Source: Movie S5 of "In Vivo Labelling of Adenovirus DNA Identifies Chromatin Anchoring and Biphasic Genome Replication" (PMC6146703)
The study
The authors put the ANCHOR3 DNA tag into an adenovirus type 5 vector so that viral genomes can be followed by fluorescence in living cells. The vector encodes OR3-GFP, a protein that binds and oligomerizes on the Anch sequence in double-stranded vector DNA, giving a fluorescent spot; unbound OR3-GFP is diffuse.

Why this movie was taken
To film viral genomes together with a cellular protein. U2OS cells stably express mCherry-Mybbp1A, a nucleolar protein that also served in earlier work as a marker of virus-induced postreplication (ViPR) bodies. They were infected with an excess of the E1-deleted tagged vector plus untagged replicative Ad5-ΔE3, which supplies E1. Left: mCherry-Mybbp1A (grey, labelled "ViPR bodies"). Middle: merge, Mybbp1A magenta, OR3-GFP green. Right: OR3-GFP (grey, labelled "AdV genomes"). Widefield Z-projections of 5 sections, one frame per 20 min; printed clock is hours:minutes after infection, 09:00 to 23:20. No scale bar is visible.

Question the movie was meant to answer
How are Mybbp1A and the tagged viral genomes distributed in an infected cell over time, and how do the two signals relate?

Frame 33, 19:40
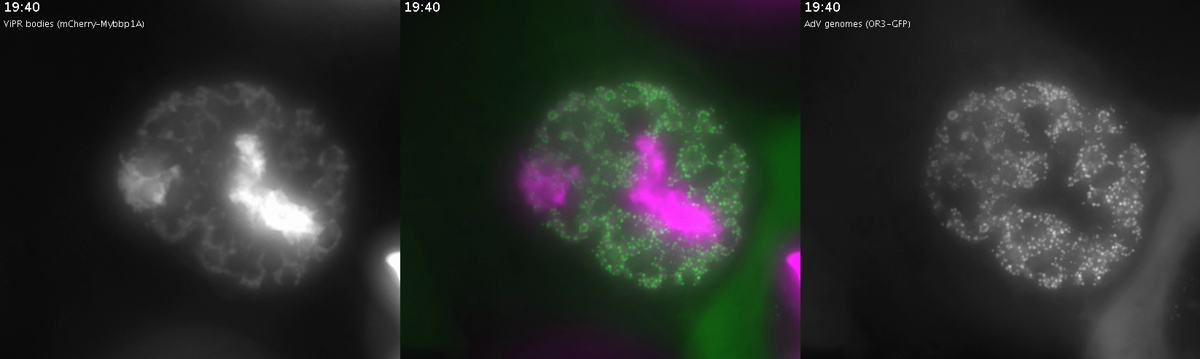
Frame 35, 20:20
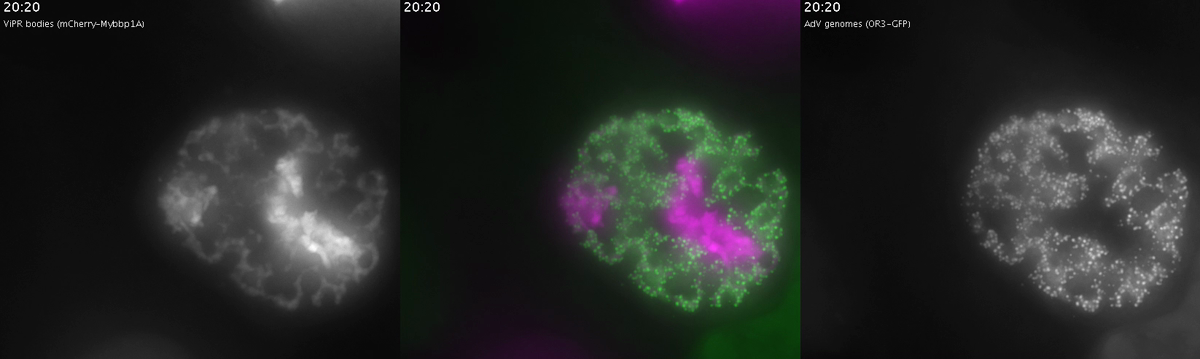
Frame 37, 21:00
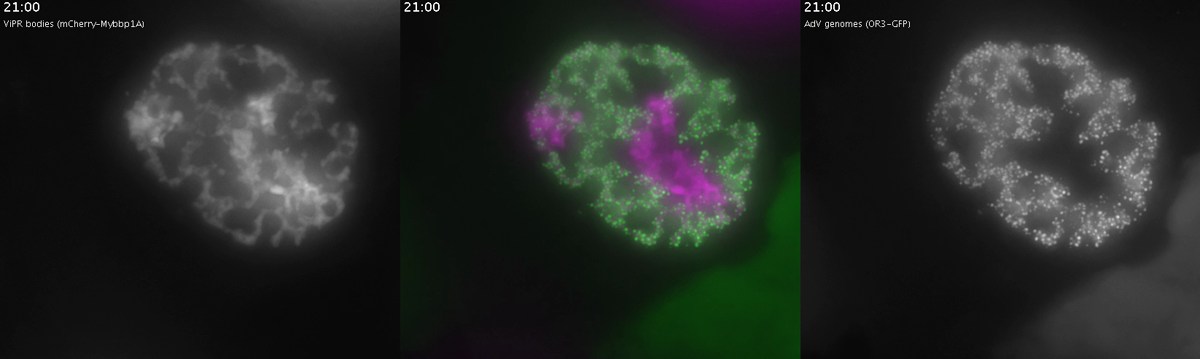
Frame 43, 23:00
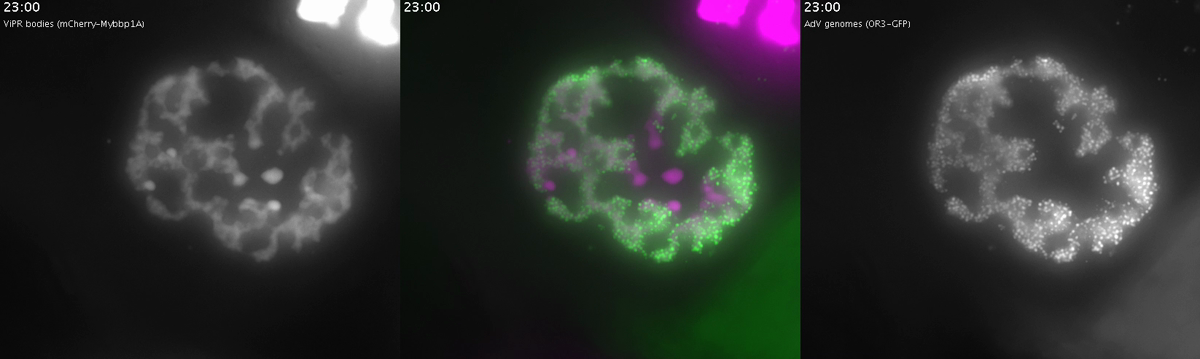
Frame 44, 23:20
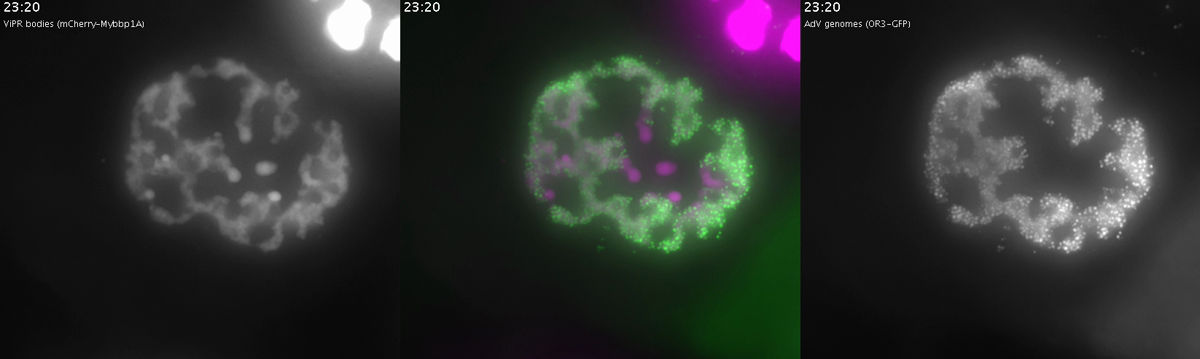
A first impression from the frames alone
Late Mybbp1A droplets appear to descend from foci already present in the fraying nucleolus. Two bright foci can be picked out inside the fraying small nucleolus at 20:00–20:40. As the pale material around them thins, two compact droplets with nearly the same spacing and relative placement remain to 23:20. The link through 21:00–21:40 is less clear, because the foci are harder to see then. If the link holds, these remnants are durable subdomains left as a surrounding phase dissolves, rather than the random pinched droplets my notes proposed. Nucleoli are known to have distinct internal subcompartments, and stopping rRNA synthesis can segregate them into caps. That these foci are such a subcompartment, or mark an rDNA cluster, is inference.

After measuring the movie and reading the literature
Nucleolus melts but bright spots inside persist
In one adenovirus-infected cell, two compact bright spots of a nucleolar protein left at the end can be followed back frame by frame to spots already inside the small nucleolus before it dissolved, so they look like leftovers and not newly formed drops.

This rests on one cell, and no marker identifies what the droplets are made of. Co-labelling, z-stacks, drug controls and more cells are not available, so cause and composition are untested.

Late in adenovirus infection the nucleolus comes apart. Here the marker Mybbp1A leaves two bright nucleoli and spreads into a lacy network carrying the viral genomes. The first reader saw two compact droplets at the site of the small nucleolus that resembled two earlier foci, but could not follow them between 21:00 and 21:40.

They can be followed. After aligning the turning nucleus to its last frame, with the two foci masked during local refinement, both are present in 17 of 17 frames from 18:00 to 23:20. At 20:00 the small nucleolus held ten peaks; the two strongest became the two droplets and none of the other eight did. Scrambled frames never reproduced either chain (0/500 and 0/1000 per setting). So 2 of 2 droplets here descend from existing structure, and random pinching is unlikely for them.

Several results limit this. A cruder alignment lost one focus at one jump. Persistence alone is not special: two weak peaks also lasted throughout. In the large nucleolus four of four droplets chain back to 20:00, but from weaker peaks; a strong peak there did not survive, and pairs of peaks converge on two droplets. Earlier tracing there is blocked by saturation.

Whether the foci are a special subdomain is roughly even odds. One sits on a thin horn and keeps its brightness while the initially brighter centre fades by more than a third, which argues against 'brightest lasts longest'. The other began as the brightest part and lost about half its signal, as a simple thick remnant would. Genome signal is low in 6 of 6 late droplets, so they do not look like ViPR bodies, the genome stores Mybbp1A is used to mark.

The paper prints this cell in Fig. 8D with the droplets visible but unremarked, and pools all foci in Fig. 8E. Its 'completely relocated from nucleoli' does not quite fit this cell. Another cell in Fig. 8F has comparable bodies at 18 h; Fig. 8A does not clearly. Fig. 9 shows protein V in compact bodies outside genomes, perhaps related. No other movie images Mybbp1A.

Durable nucleolar subdomains are known: live tracking under actinomycin D, fibrillarin foci in KSHV lytic cells, and fibrillarin outside ViPR bodies in adenovirus infection. What remains new is the traced descent of two Mybbp1A droplets in one adenovirus-infected cell.

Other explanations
1. Random pinching of a thinning strand: about 5% for A and B, since 2 of 2 precede break-up by about 2 h and 0 of 8 weaker peaks gave droplets. Open for E and F, which sit on strands and may form by merging.
2. Geometric remnant (thickest or last-eroded part, no special composition): about 35-40%. Fits B; fits A poorly.
3. New condensates or ViPR bodies: about 3%. Genome signal is low in 6 of 6 droplets; A and B predate the late network.
4. Mis-tracking between neighbours: about 3% for A, 5% for B. A second spot lies beside B at frame 38; GFP-only registration lost B, local refinement recovered it.
5. Saturation, scaling, repeated frames: saturation limits the large nucleolus before about frame 34, not the small one in frames 29-44; no duplicated frames. Uniform bleaching would not spare A.
6. Focus or projection change: position tracks unaffected; could alter brightness, and cannot be tested without z-stacks.

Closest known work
PMC5708645 (opened) is the nearest in method and behaviour: time-lapse of UBF-GFP and fibrillarin-GFP under actinomycin D; fibrillar material breaks up, rounds, fuses into 1-3 caps at the nucleolar edge. Same: live following of durable nucleolar subdomains. Differs: drug, no virus, not Mybbp1A, and the spots move and fuse while A and B stay put.
PMC9412354 (opened): KSHV lytic cells; fibrillarin ends in 1-3 large peripheral foci outside replication compartments. Same: nucleolar remnant in viral infection. Differs: other virus and protein; origin not tracked in passages read.
PMC11448090 (opened): adenovirus U2OS, fixed; NPM1 in ViPR bodies, fibrillarin in irregular ring-like structures outside them. Differs: no time-lapse tracking in passages read.
PMC13743745 (opened): stress coalesces UBF/fibrillarin at nucleolar edges. No virus in passages read.
PMC6146703 (source, opened): same cell; bulk relocation only.
PMC4456663 (abstract; text searched for caps/foci without match): MYBBP1A leaves nucleoli when rRNA transcription falls.
PMC2808258 (adenovirus nucleolar proteomics): not in the open collection, unread.
LEFT AS NEW: traced descent of late Mybbp1A droplets from pre-existing nucleolar foci in adenovirus infection, two droplets in one cell.

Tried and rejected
- First tracking script gave no output; rewritten.
- GFP-only registration lost B at frames 36-37; local refinement restored it.
- Gaussian size and flux fits were unstable; no size claim made.
- Chain length alone as proof: rejected, since other peaks also persist; the contrast ranking and positions carry the claim.
- High early contrast as a general rule for survival: rejected, fails in the large nucleolus.
- Large nucleolus before about frame 34: too near saturation.
- Foci before 18:00 not tracked, so whether they precede infection effects is unknown.
- ViPR-body identity: disfavoured by the GFP measurement.

